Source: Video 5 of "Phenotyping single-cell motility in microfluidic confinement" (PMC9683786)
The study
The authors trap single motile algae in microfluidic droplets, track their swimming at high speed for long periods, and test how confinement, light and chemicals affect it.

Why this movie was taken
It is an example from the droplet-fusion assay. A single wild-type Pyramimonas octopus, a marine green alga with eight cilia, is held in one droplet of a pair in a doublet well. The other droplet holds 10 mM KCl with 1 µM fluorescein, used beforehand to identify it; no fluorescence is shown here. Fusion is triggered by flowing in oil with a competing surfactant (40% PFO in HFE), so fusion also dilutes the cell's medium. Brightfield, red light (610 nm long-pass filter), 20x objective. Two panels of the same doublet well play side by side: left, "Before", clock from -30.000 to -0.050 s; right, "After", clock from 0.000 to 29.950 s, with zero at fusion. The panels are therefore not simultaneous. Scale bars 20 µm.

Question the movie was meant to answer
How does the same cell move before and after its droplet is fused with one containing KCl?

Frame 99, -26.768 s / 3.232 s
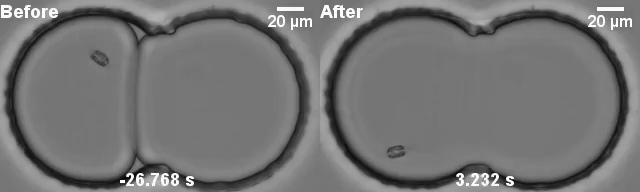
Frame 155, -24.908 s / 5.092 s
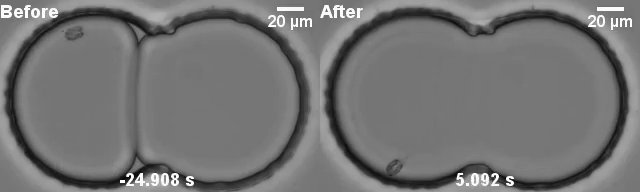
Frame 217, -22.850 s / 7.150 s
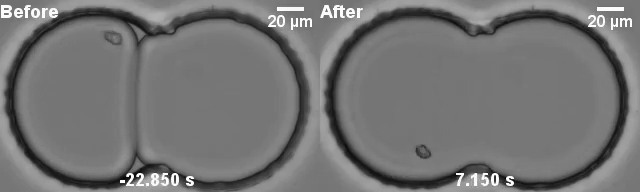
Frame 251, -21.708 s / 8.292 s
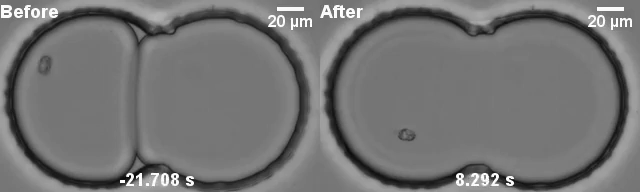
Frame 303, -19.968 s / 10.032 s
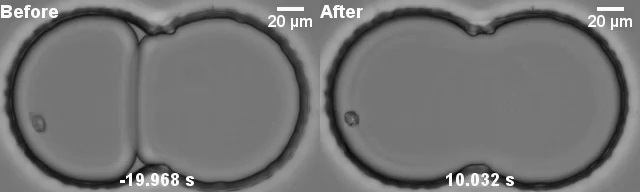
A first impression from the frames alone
Sustained swimming collapses seconds before the body visibly rounds up. Frames: by about 2.5-3.3 s the cell has lost most of its progress, yet it is still clearly elongated with two dark bands and a pale cleft (frames 78-103). It looks shorter from about 9-10 s, and is nearly round in sharp focus only by about 17.3 s. Inference: loss of runs is therefore unlikely to be a mechanical result of gross rounding. A fast step, such as a change in membrane potential, calcium entry or shear at fusion, may hit ciliary coordination first, with slower water entry changing shape later. Small ions cross about 100 µm in a few seconds (established), which fits the early step. The background does not mention a two-stage response.

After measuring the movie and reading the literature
Diluted alga stalls before its body rounds
In one eight-ciliated marine alga (1 of 1 cells measured), swimming speed fell about six-fold within a few seconds of its drop being merged with dilute potassium chloride, while the body was at most slightly stubbier; it clearly shortened at 7 to 9 seconds and swelled into a ball only after about 22 seconds.

First, the limits. This is one cell in one fusion. The movies of the other four KCl cells and of the controls are not available, and no test separates ions from osmotic stress.

Merging the droplet with 10 mM KCl mainly dilutes the medium: sodium falls from 395 to 197 mM and calcium from 8.75 to 4.38 mM, while potassium barely changes. The reader proposed that swimming fails first and shape later.

In this cell the broad order is real. Median speed was 132 µm/s before fusion, 85 and 70 µm/s in the first two seconds, and about 20 µm/s from 4 to 9 s. In sharp side-on views, length and width stay within their earlier ranges to 7 s; length is clearly reduced by 7-9 s. The body is stably round only after 22.5 s.

The order is not perfectly clean. Aspect ratio in the same views is already slightly low at 2-7 s, 1.41 against 1.45-1.50 in equal windows before fusion, and 1-s width briefly leaves its range at 2.47 s. A small shape change could therefore accompany the slowing, or a slow cell may show few tilts. I claim only that gross rounding came later. Views from 10 to 22 s are often end-on and are uncertain.

Fast bursts return at about 10.6, 12, 17 and 20-22 s, reaching 318-531 µm/s in a stubby cell. They end as the volume proxy rises to about 1.5-fold, after 22 s.

The cause is untested. Unfused cells also have slow bouts, in 5 of 7 panels, one lasting 15 s with normal shape. Fig. 7C row 5, which matches this movie by track and burst times, has a slow spell of about 27 s before fusion. The state may be ordinary, evoked or coincidental. No control row of five shows a persistent drop at fusion, which argues against shear or surfactant. Potassium depolarisation looks weak; lost calcium, lost salt and slight membrane stretch remain open.

Generality is doubtful: the abrupt collapse is clear in 1 of 5 KCl rows. The authors already report immediate erratic swimming and gradual decay and plot this cell's speed. They do not report body rounding. The nearest outside work is hypo-osmotic shock in Chlamydomonas, with flagellar calcium rises, swelling and altered gliding. What is left as new is the timing of rounding and swelling in one cell, a modest result.

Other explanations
1. Entry into the species' ordinary slow/stop state, evoked or coincidental (about 25%). For: an untreated cell (video 2, 120 µm) fidgets for 15.3 s with normal shape; Fig. 7C row 5, which I identify as this cell, is dark blue for about 27 s before fusion. Against: onset at fusion.
2. Small early swelling or membrane stretch drives both steps (about 15%). For: AR 1.41 against 1.45-1.50 at 2-7 s, 1-s width excess at 2.47 s, later 1.5-fold volume proxy. Against: length and width medians stay in range to 7 s.
3. Flow, shear or PFO (about 4%). Against: control fusions share them and stay active in 5 of 5 rows at first.
4. Tracking or splice artefact (<2%). Against: no missed detections, no repeated kept frames, same method gives 132 µm/s before, three thresholds keep the order.
5. Tilt as the cause of rounding: partly true at 10-22 s; unlikely after 22.5 s, when AR is near 1.07 and width has risen to 14 µm.

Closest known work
Nearest outside paper opened: PMC5111745. In Chlamydomonas, hypo-osmotic shock causes cytosolic Ca2+ rises (first at 15.9 s), independent flagellar Ca2+ rises, body swelling, and flagella leaving the gliding posture, blocked by ruthenium red. Same: dilution alters flagellar function and swells the cell. Different: freshwater, gliding, deionised water; 50% dilution gave no cytosolic rise; no shape-versus-speed order in the passages read.
PMC9683786 (opened, source): same cell's speed; no body shape.
PMC7616082 (opened): run-stop-shock states in P. octopus; no dilution found.
PMC12029575 (abstract only): motile to spherical non-motile dinoflagellates at low salinity, not seconds.
Left as new: the timing of gross rounding and swelling relative to speed loss and bursts, in one cell.

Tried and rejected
Frame repetition, threshold choice and literal immobility at 2-9 s (20 µm/s, above the paper's 5 µm/s stop limit) as explanations: rejected. Loss of all fast motion: rejected, bursts to 531 µm/s. Perfectly constant shape during the slowing: not supported, because orientation-selected AR is slightly low at 2-7 s, so the claim is narrowed to gross rounding. K+ depolarisation: weakened by Table 1. Speed-linked blur does not explain the unchanged width: slow 'before' frames (<60 µm/s, n = 48) have width 11.12 against 11.21 µm in faster ones. A two-stage response as a general KCl effect: against, 1 of 5 rows. Searches found no direct precedent in open-access titles and abstracts.

